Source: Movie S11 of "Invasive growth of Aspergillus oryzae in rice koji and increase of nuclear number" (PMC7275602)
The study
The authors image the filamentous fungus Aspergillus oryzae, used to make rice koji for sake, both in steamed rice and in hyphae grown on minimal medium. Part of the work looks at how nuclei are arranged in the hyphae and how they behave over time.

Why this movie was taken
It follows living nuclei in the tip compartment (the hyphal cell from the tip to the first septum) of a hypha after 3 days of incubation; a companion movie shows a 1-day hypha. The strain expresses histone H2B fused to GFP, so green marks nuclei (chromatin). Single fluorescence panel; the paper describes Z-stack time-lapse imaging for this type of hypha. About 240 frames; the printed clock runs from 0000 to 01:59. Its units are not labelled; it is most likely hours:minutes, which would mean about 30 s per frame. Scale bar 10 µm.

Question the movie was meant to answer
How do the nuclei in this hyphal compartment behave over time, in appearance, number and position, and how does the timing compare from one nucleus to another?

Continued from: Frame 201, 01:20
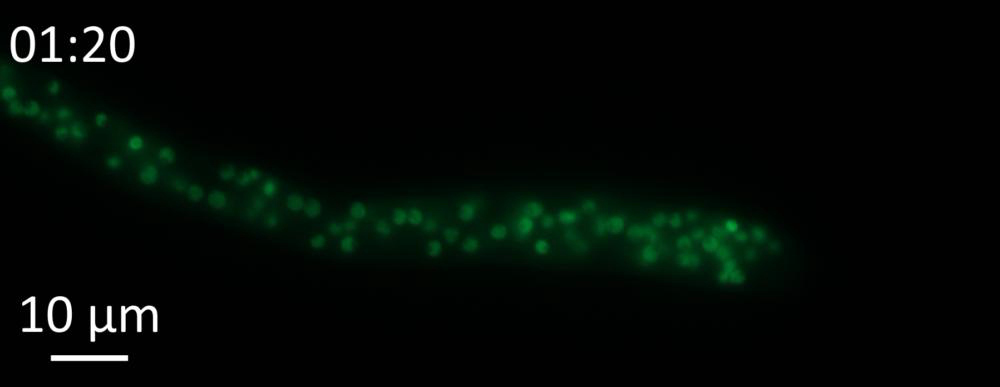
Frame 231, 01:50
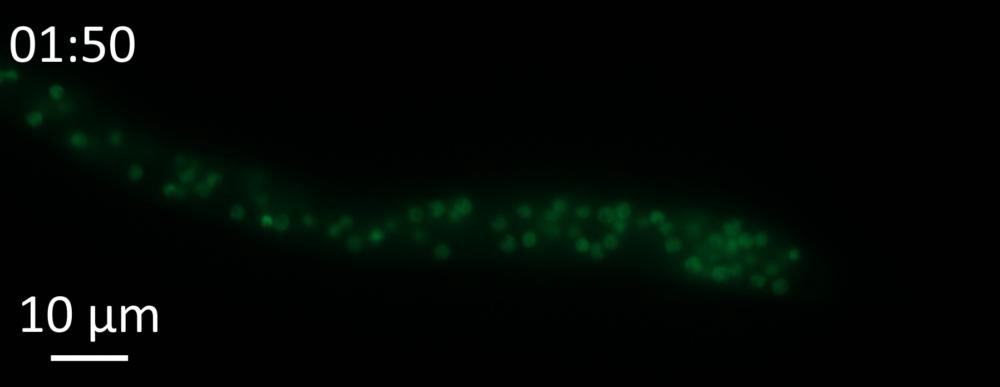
The daughter nuclei stay in interphase through 01:50, about an hour after division if the clock reads minutes. They remain about 2 µm across, many with a dim nucleolar notch, and none joins a shared condensation. The gradual dimming is probably bleaching.

Their spacing keeps changing. The foremost nuclei fall back about 2 µm by 01:30, then advance about 5 µm by 01:50. The diffuse apical signal moves about 4 µm forward over the same half hour, so reversible transport is probably superimposed on slow tip growth. A stretch about 7 µm long opens mid-hypha at 01:35 and has refilled by 01:45, but nuclei lie there at the first depth at 01:35, so it is a gap in this plane only. Nuclei also curve around dark cores, near the tip at 01:30 and farther back at 01:50, perhaps around vacuoles, which are unlabelled.

One compact bright body in the rear half moves about 7 µm tipward from 01:30 to 01:45 and is gone from this plane at 01:50. A dense body stands at the matching place at the first depth from 01:48 to 01:52, so it most likely changed depth rather than decondensed. The bright body at 01:50 in this plane lies on the opposite flank and is a different nucleus.

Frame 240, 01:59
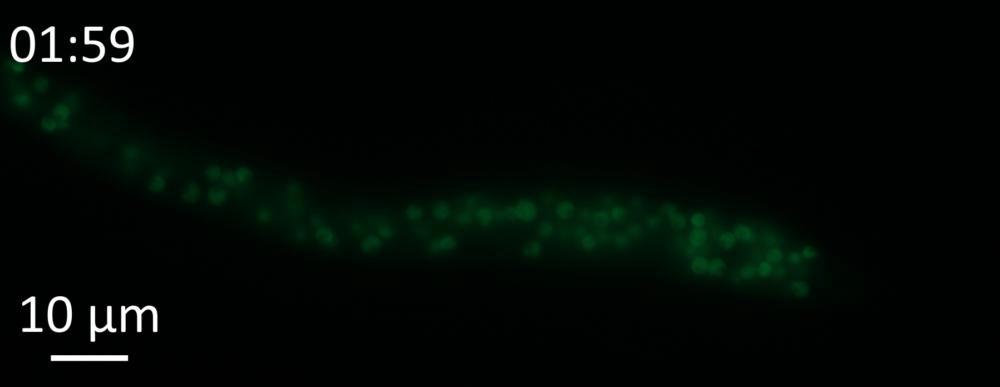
The daughter nuclei stay in interphase to the end, about 2 µm across with no shared condensation, while transport keeps remodelling the crowded subapical cytoplasm. The nuclei packed in the core at 01:50 lie in files along both flanks by 01:52–01:53. By 01:56, nuclei bridge the flanks at the rear, and by 01:59 they surround a dark core. In this plane the flank files are therefore transient, whereas the first depth still showed files at 01:59, so the arrangement differs with depth. Microtubule tracks or a vacuole could shape these patterns, but neither is labelled.

The foremost nucleus on one flank creeps forward about 2.5 µm without reversing, about 0.3 µm/min if the clock reads minutes, and the diffuse apical signal advances at a similar rate. That fits slow tip growth, though the apex is not outlined. Nuclei behind it reshuffle independently.

A compact bright body in the rear half drifts about 5 µm tipward and is still distinct at 01:56. It lies on the other flank from the one that faded at the first depth, so they are separate nuclei. By 01:58 it cannot be identified, so decondensation and loss from focus both remain possible.

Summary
The tip compartment of this *A. oryzae* hypha is a multinucleate cytoplasm whose nuclei share a division clock but move individually. The clock runs through 0000–01:59 twice: the second run shows the same minutes at another depth, since nuclei of the two runs match best at the same clock reading and about half coincide. I read the units as minutes; in the companion 1-day hypha, stamped the same way, the foremost nuclei advance about 0.6 µm per unit, plausible only for minutes.

Nuclei were oval or lobed at 0000, rounder by 08 and mostly smooth, notched spheres by 30, still in interphase. Chromatin condensed from 48–49 near the tip and by 50–51 along the whole 90 µm in view. Sisters separated at 52–54, again tip first, and by 55–56 most nuclei were small, smooth and about 1.5 µm across. They grew to about 2 µm by 01:05 and stayed in interphase until 01:59. Mitotic kinase activity spreading through shared cytoplasm probably coordinated this. Nuclei drifted tipward together at 04–09, probably with cytoplasmic flow; otherwise neighbours moved at different speeds and directions, probably by microtubule motors plus flow. They moved least while condensing and most just after division. The foremost ended about 13–14 µm farther forward, and the diffuse apical signal advanced similarly, so the tip probably grew slowly.

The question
The movie answers timing best. Visible nuclei passed from condensation to daughters in about six minutes (49–55), with the rear lagging the tip by one to two minutes: a fast wave, comparable to the parasynchronous mitosis described for *A. nidulans* (PMC7600787). Both depths show the same order, so a focus artefact is unlikely. Number per plane rose from roughly 35–40 to 50–60, and paired masses at 52–54, one pair still joined by a chromatin thread, show division directly. Counts per plane are incomplete and the two planes overlap. Appearance changed from smooth spheres (47) to lobed chromatin (50, 51), paired masses (52–54), then small round nuclei (55 to 01:59). Positions changed continually. I cannot measure full cycle length, follow every sister or confirm the compartment's rear boundary.

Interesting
1. Nuclei may form a shell around a core just after division. From 53 to 61 the first depth shows flank files around a hazy core, while the second shows nuclei across the width, as expected from a mid-plane and a shallower section. Vacuoles could exclude nuclei. Confidence is moderate for that interval and low later; test with full 3D stacks and a vacuole dye.

2. Nuclei rounded up early: elongation fell from about 1.5 at 0000 to 1.25 by 08 and 1.15 by 20, with projected area unchanged near 5 µm². Reduced pulling or recovery from mounting stress fits better than growth. The change is clear but its cause is not. Test with a nuclear-envelope marker, microtubule depolymerization and different light doses or settling times.

3. A few compact, bright nuclei stay outside the shared mitosis, such as those mid-hypha at 0000 and 19; at 50–51 two remained round and dense among lobed neighbours. Some that seemed to vanish had moved to the other depth. They could be arrested, degenerating or insensitive to the shared signal. *A. oryzae* can degrade whole nuclei by autophagy, but this was reported in basal cells (PMC3004950). I am confident they occur, less so that any one persists throughout. Test with 3D tracking, a spindle marker, a nuclear-import reporter and autophagy mutants.

